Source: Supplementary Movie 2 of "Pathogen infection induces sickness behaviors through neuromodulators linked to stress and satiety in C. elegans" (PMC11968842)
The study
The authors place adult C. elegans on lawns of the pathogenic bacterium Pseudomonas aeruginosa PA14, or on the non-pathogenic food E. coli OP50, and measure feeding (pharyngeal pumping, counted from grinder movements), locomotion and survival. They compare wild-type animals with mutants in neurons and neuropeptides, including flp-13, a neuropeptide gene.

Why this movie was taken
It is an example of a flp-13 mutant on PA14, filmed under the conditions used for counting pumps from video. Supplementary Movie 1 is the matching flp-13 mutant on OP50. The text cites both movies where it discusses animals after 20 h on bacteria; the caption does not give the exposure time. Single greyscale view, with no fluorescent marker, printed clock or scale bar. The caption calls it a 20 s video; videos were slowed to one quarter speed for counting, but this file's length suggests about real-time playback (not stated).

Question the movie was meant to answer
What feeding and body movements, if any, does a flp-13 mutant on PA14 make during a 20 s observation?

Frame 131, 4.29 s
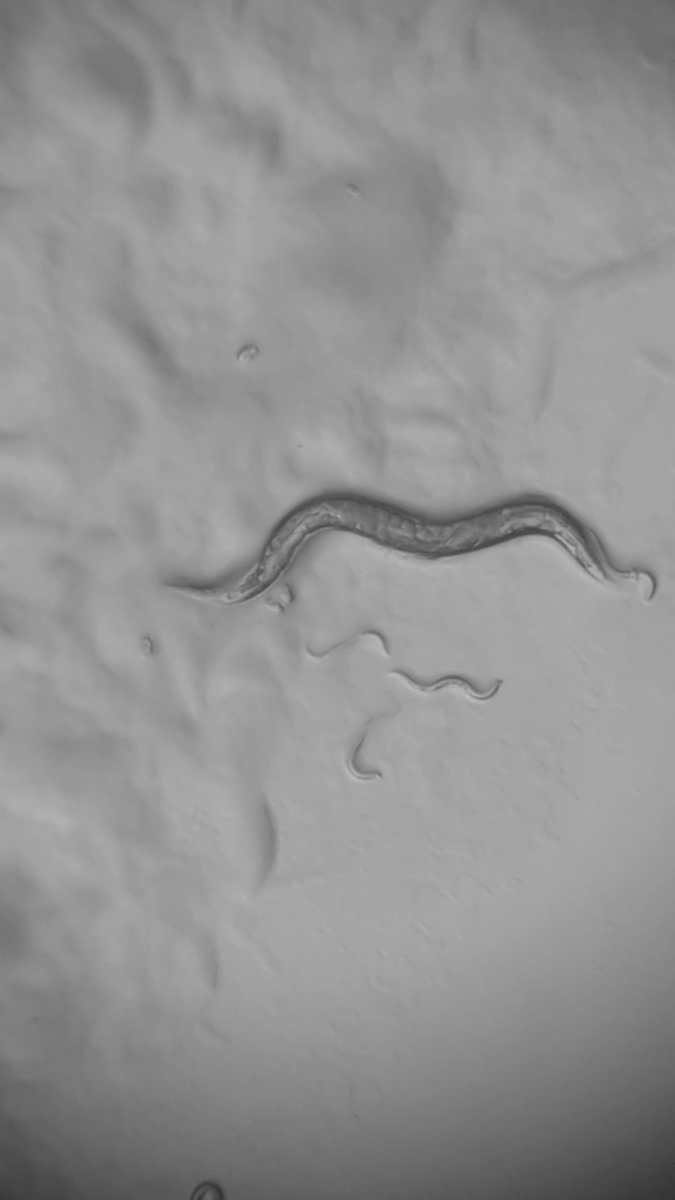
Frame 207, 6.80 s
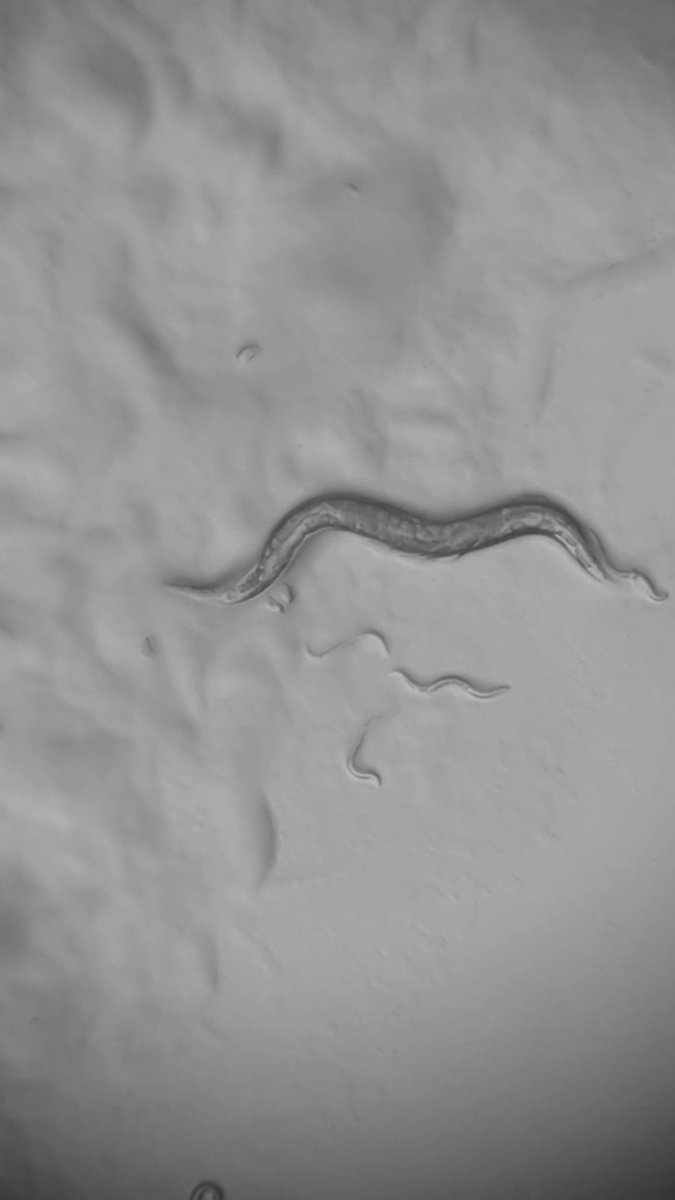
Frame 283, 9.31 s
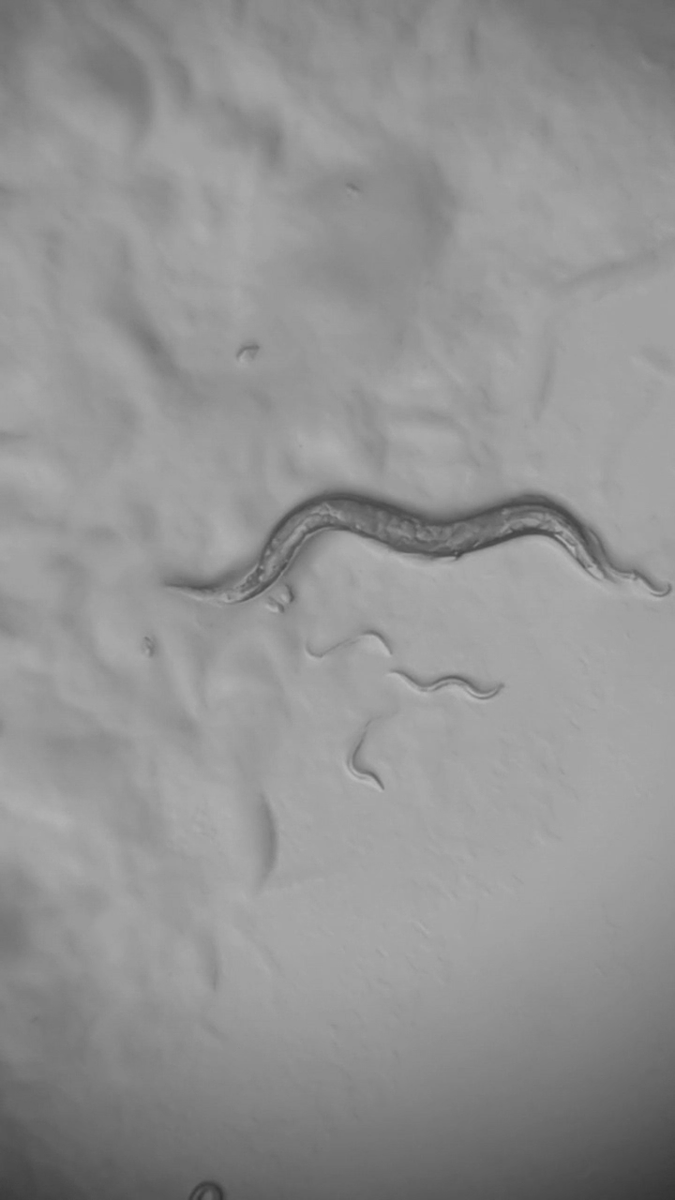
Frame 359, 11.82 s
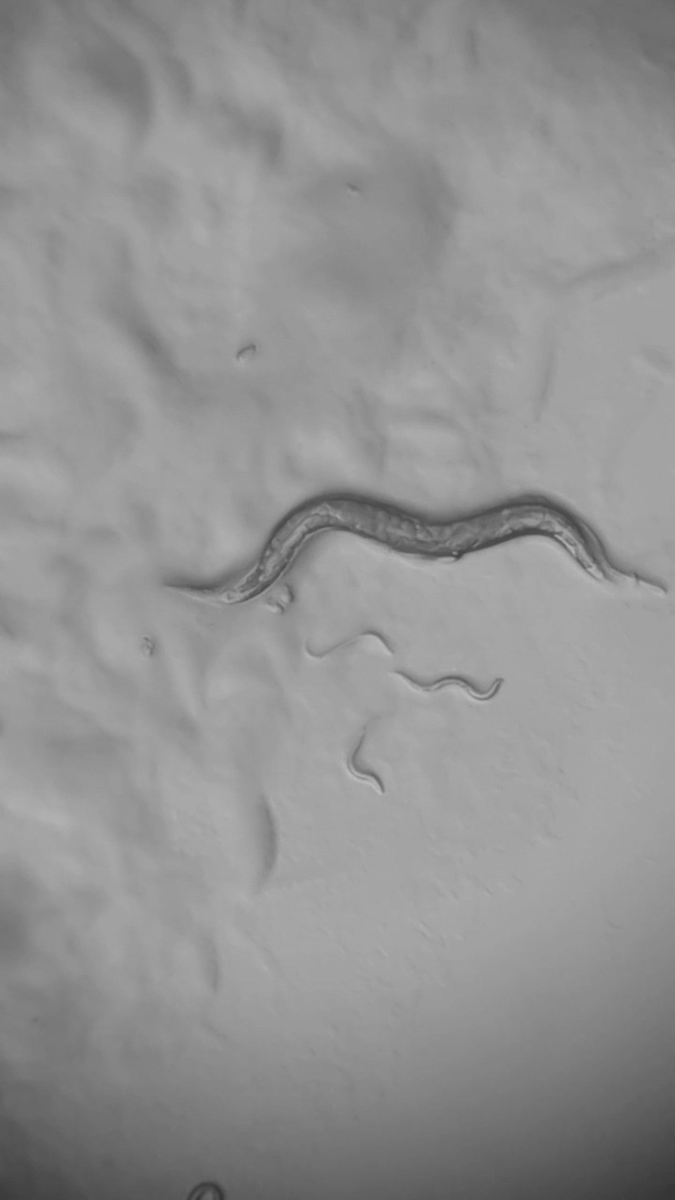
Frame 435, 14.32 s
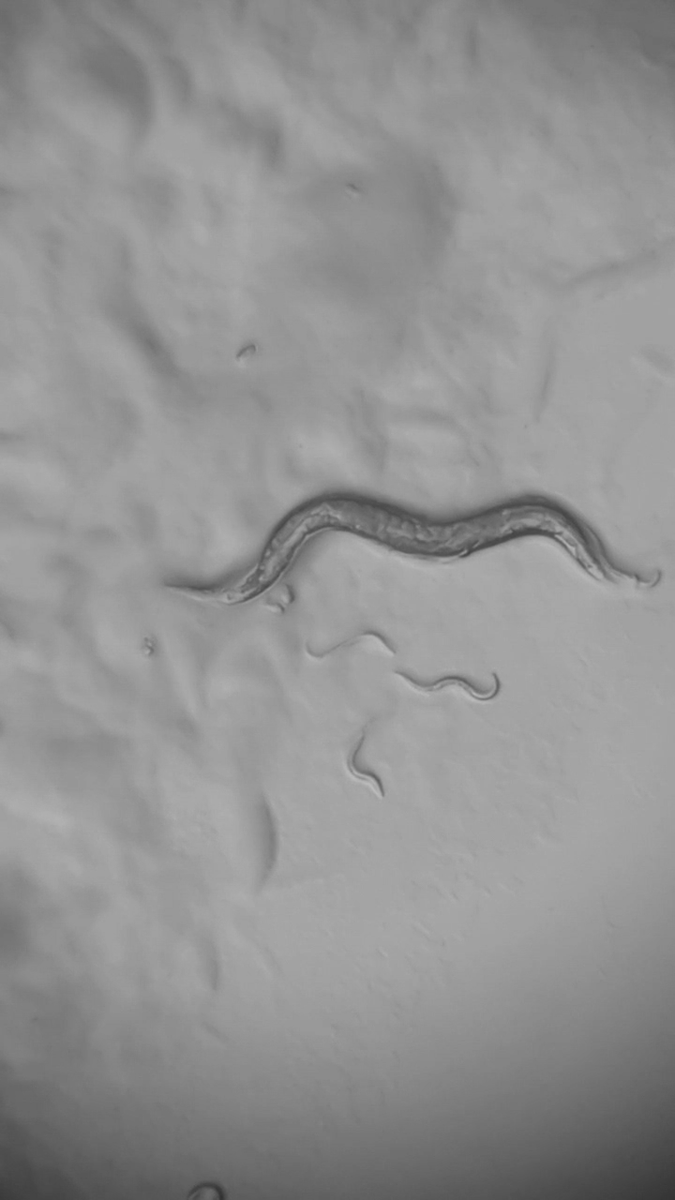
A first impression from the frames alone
A small feature at the presumed vulva appears, condenses to a dark point, draws into a streak and disappears. Seen: only faint pale slivers lie along this edge early on. An oblique dash forms between about 4 and 8 s, then a compact dark point from about 9 to 15.5 s, then a fine streak from about 16 s, which fades by about 18.2 s. The adult's trunk does not move. Inference: this could be the tip of a larva bending at or out of the vulva, a larva outside it, or vulval or uterine muscle activity in an adult that otherwise looks inactive. Vulval activity would be a sign of life in the adult; an emerging larva would point to internal hatching.

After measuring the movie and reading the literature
A young larva probably moves against an adult worm
The small dark feature that comes and goes on one still adult's edge is most likely the moving head of a newly hatched worm lying along its side, not the adult's egg-laying opening at work.

The adult in this movie lies still on PA14 with small larvae around it. The first reader saw a feature come and go at its lower edge and wondered about the vulva or an emerging larva. The feature is real: one feature, on one adult. A dash at about 5-7 s becomes a strong dark point from about 9 s and an oblique streak from about 16 s, and is gone by about 18.5 s. Its contrast of 45-59 grey levels compares with 1-3 on most blank agar. There are no duplicate frames, and brightness and registration are steady.

The place is not what was presumed. The C. elegans vulva sits near mid-body (established knowledge); the feature lies 75-95 pixels from the midpoint, whichever end is the head. It also creeps by about 17 pixels, unlike a fixed opening.

Nor is it alone. A strip of alternating, reversing bands runs back from it along the edge, about 144 pixels long including the tip's excursion. Three free larvae measure 111-135 pixels. The edge directly opposite is quiet. Movement centres on the outline and spreads slightly outside, while the interior beside the strip is at control level. Movement is strongest at or near one end, as at the moving tip of all three free larvae.

Two tests gave no support. The tip and the strip do not change pace together (correlations 0.02 and 0.10), though one of the three free larvae also shows no such coupling. No travelling wave was found along the strip. So the link between tip and strip rests on continuity, length and position.

The best reading, inferred at about 78%, is a whole young larva pressed along the adult, its head swinging in and out of contrast. Debris moved at the tip, or a larva half out of the vulva, remain possible at about 8% each; the vulva itself could not be identified. Vulval muscle activity is unlikely. The feature is therefore no evidence that the adult is alive.

The only other movie shows a moving adult on OP50 with no larvae seen, so it cannot test this. The paper's text and the figures viewed report egg-laying, pumping, quiescence and death but nothing on larvae touching adults. Adults stay on plates for 20 h, so young larvae are expected. Larval attraction to adults is published (PMC8492707), as is internal hatching under stress (PMC7229185). A single case adds little. Larvae beside a still adult might mimic adult movement in scoring videos; that is a caution, not something tested here.

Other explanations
1. Larva part-way out of the vulva (~8%). For: the strip crosses the body midpoint (x~381); weak tip-strip coupling does not exclude it. Against: the tip is 12-19% of body length from the midpoint; activity lies on both sides of the midpoint over about a larval length; no interior movement beside the strip. Not tested: the vulva could not be identified at this resolution.
2. Debris or bacteria at the tip moved by a larva or by fluid (~8%). For: it changes shape and vanishes; tip and strip do not co-vary. Against: continuity with the strip, larva-like rate, slow forward creep.
3. Vulval or uterine muscle activity of the adult (~4%). For: tip and strip may be separate events. Against: wrong position for a mid-body vulva; ~17 px of travel along the edge; mid-body texture shifts only ~0.3 px.
4. Focus, compression or meniscus alone (~2%). For: the faint strip bands could be partly meniscus. Against: localised, strong, >8 s, absent from neighbouring and opposite edges.
The adult's slow edge shift (sd ~0.3 px) is not evidence of life: drift, pushing by larvae and faint tone cannot be separated.

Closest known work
PMC8492707 (nearest, opened): larvae are attracted to adult hermaphrodites in chemotaxis tests; old mothers vent yolk through the vulva. Same: larvae near adults. Differs: no infection or quiescence, yolk venting on day 4+. Left as new: only one example of contact with a still adult on PA14, no new mechanism.
PMC7229185 (opened): stressed mothers hatch young internally, which later break out. Differs: I found no sign of internal hatching here.
PMC13340241 (word search only, no matching passage; abstract): commensals induce internal hatching. Differs likewise.
PMC4445038 (abstract only): starved L1 aggregation. Differs: larvae with larvae, starved.

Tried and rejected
Vulval activity as a sign of life: disfavoured on position, travel and extent. Compression artefact near frames 497-525: rejected, the feature outlasts it. Tip-strip coupling, first version: swamped by shared frame noise (controls 0.89). Repeated with background noise regressed out and free larvae as controls: no tip-strip coupling, but one of three known larvae also shows none, so inconclusive. Travelling-wave test: none found, and not run on the free larvae, so inconclusive. Edge-position residuals: unreliable where the spline fits poorly, replaced by intensity residuals. Larva emerging from the adult's right end: a larva with a collar-like mark lies there, its relation to the nose unresolved.

